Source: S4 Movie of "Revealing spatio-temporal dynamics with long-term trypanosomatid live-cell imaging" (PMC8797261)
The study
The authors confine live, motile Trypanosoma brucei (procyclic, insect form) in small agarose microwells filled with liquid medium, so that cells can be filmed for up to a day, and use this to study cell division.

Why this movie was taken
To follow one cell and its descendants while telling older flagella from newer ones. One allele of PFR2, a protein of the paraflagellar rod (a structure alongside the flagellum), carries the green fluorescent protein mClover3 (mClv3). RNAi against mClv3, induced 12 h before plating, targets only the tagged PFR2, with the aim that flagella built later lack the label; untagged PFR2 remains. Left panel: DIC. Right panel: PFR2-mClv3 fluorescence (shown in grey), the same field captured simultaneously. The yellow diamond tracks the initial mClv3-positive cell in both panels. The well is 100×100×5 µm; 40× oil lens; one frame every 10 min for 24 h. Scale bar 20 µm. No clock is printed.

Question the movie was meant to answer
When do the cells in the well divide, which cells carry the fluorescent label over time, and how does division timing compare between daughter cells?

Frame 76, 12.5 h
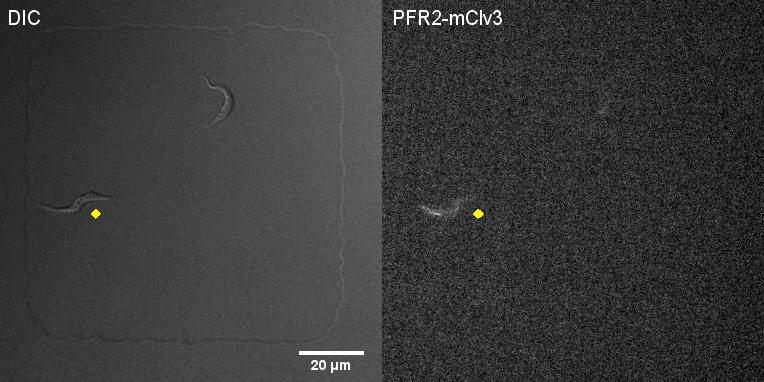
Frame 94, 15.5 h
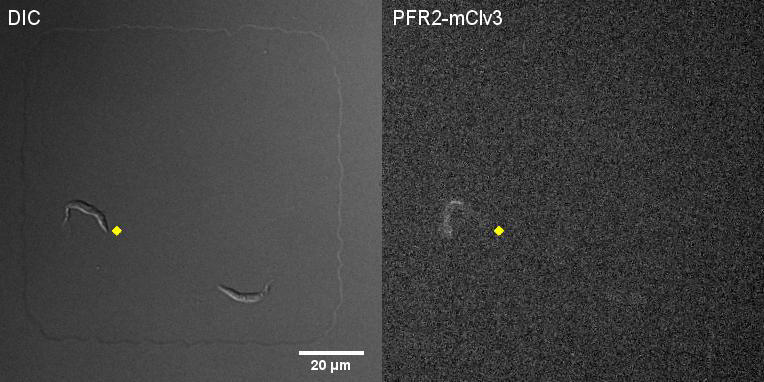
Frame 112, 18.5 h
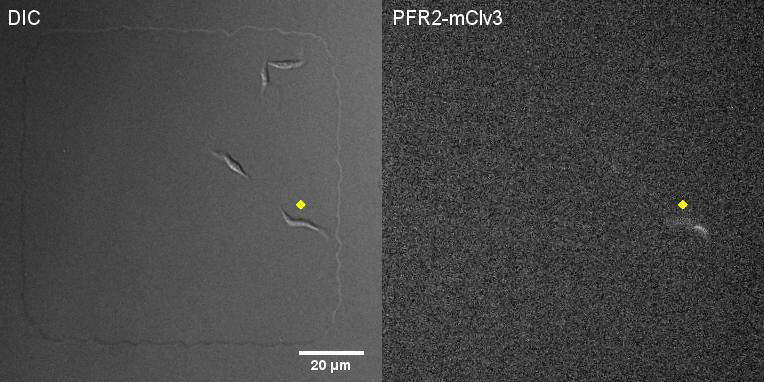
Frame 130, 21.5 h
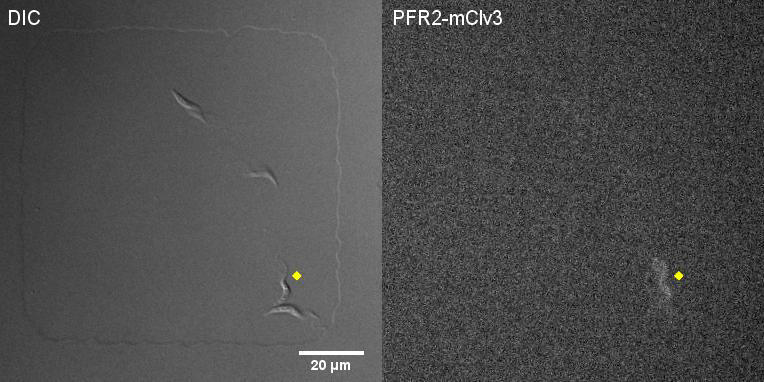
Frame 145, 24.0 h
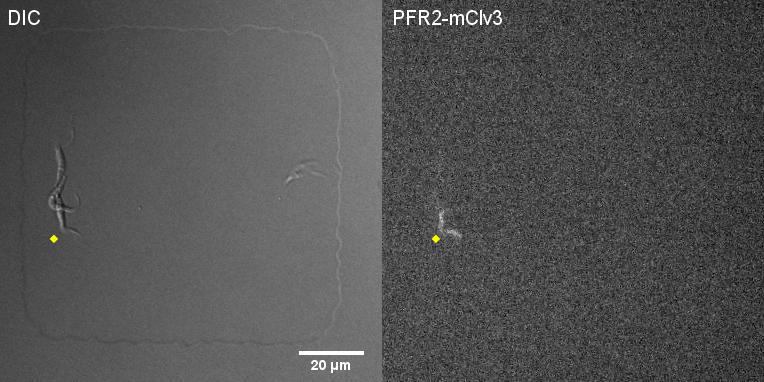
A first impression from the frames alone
Posterior-inward rosettes that mix cells from both second-round divisions. Seen: all four cells converge on one point by the wall at 19.0 h with thin ends outward, three dark cells form a three-armed star in the open well at 21.2 h, and groups of three recur at 22.0 and 22.3 h, with scattering in between. The star includes cells from different second-round divisions and forms after all four were separate at 19.7 h, so a retained cytokinetic bridge cannot explain it. Inference: several posteriors may gather through shared stickiness or a secreted patch. These could be an early small-scale form of group behaviour. The star away from the wall argues against wall trapping alone.

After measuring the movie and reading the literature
Swimming trypanosomes often rejoin, sometimes tail to tail
In two of three small wells where it was counted, pairs of insect-form trypanosomes were in contact about six times as often as chance predicts (23 of 85 and 24 of 70 frames), often joined at their rear tips, but a third well showed no such excess.

Procyclic trypanosomes swim flagellum-first, so chance meetings should seldom join two rear tips. The first reader noticed late groups of three and four. Groups exist, but clean posterior-inward ones are rare, and the wider event is an excess of contacts that begins with two cells.

Three limits come first. S3, the same well size at 20x, shows no excess: 2 of 44 two-cell frames in contact against 3.3 expected. Frames are ten minutes apart, so attachment and release cannot be watched. Contact type was scored by one unblinded eye.

At 19.0 h all four cells have posteriors at one point by the wall; this is the one clear case inside the stated window. A three-cell case occurs at 18.3 h. The cells are all separate at 19.7 h and at later times. The 21.2 h star, enlarged, looks like a tail-to-tail pair plus a bent third cell with its posterior outward; others are chains, T-contacts or crossings. Any three of four cells must include both second-round divisions, so that part of the claim holds.

Re-pairing outlines from different frames keeps each cell's real use of the well. It predicts 3.7 contact frames in 85; 23 are seen, 12 of them between 9.3 and 12.3 h. Seven of the 23 are clearly tail-to-tail, where random tips within 2.5 um would give about 0.1 frames. With four cells, 23 of 31 frames show contact against about eight; seven show large groupings against 0.6, two of them unreliable.

Untagged SmOx cells without RNAi repeat it in the S1 right well: 24 of 70 against 3.9, about half clearly tail-to-tail, with up to seven frames possibly involving a dividing cell. An earlier S1 count had run the other way because it segmented the drifting wall. S5 and S8 were only sampled.

Reversible stickiness at the posterior tip fits best in these two wells. Joined bodies sometimes stretch in opposite directions, in open water and at walls. Chance overlap fails on totals. A retained division link explains only recent sisters. Group signalling is not needed but is not excluded. Whether stickiness is native or induced by light, confinement or medium is untested.

Passages searched in the paper, and Figs 1 and 3, do not report it; S2 Fig was not opened. The nearest opened paper describes flagellar fusion between procyclic pairs; joining by the posterior is what would be new. Video-rate filming with a posterior marker, fresh medium and varied light would decide.

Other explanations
(1) Chance overlap at different depths: fails for total contact (23 vs 3.7; 24 vs 3.9) but may explain individual messy groups (128, 132, 137, 145), all of S3, and perhaps the early frames 16-56 (5 vs 1.8); 5% as main cause. (2) Wall trapping: the null keeps real positions but not simultaneous wall-following of two cells; many pairs are mid-well; 5%. (3) Retained cytokinetic bridge: explains pairs just after division (13, 111-113) and perhaps S1 76-78 and 82-85, where a cell may be dividing, so S1's 24 includes up to 7 doubtful frames (17/70 without them, still above 3.9). It does not explain cells far apart in 62 of 85 main frames that later rejoin; 8%. (4) Attraction or coordinated behaviour without adhesion (secreted patch, early social motility): no direct evidence; two cells suffice for the contacts; not excluded at this sampling; 12%. (5) Stickiness induced by light, confinement, debris or medium: a sub-form of the best explanation, not separable here; the burst at 9.3-12.3 h and S3's absence fit it, the S1 contacts from 3.2 h and continued division do not require it; about 40% as the reason for adhesion, if adhesion it is.

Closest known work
Nearest opened: PMC11796343 (passages): procyclic pairs transiently fuse flagella and exchange proteins. Same: reversible pairing of procyclic cells. Differs: flagella rather than posteriors, a small proportion of cells, shared membrane. PMC5570225 (passages): procyclic cells in the fly midgut join, synchronise and leave clusters; differs in dense tissue and no posterior joining in passages seen. PMC4214818: social motility on plates; my search words hit only its reference list, so it was not tested properly. PMC8807625 and PMC7426175: abstracts only, group taxis, not adhesion. What would be left as new: repeated contact of separated procyclic cells at their posterior tips, above chance, with only two cells present. Background knowledge: daughters are last linked by their posteriors at division; trypanosome agglutination and trypanosomatid rosettes are known. Seven searches (16, 17, 28, 29, 35, 37, 39) of titles and abstracts found no report; older or paywalled papers could hold one.

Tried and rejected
Against the reading: S3 no excess (2/44 vs 3.3); only 7/23 main two-cell contacts clearly tail-to-tail; early main frames weakly enriched (5/41 vs 1.8); the 21.2 h star is not a clean rosette. Failed analyses: first segmentation picked up the wall, replaced in 14; a check gave no output and is unused; a check's S1 result (17 observed, 23.9 expected, null 0.341) ran against the claim but segmented the drifting wall and gave blank crops; a check crashed; a check corrected drift. Dropped: that all groups are posterior-inward rosettes; that they need three or more cells; that pairs release 'within minutes' (not resolvable at 10-min sampling).

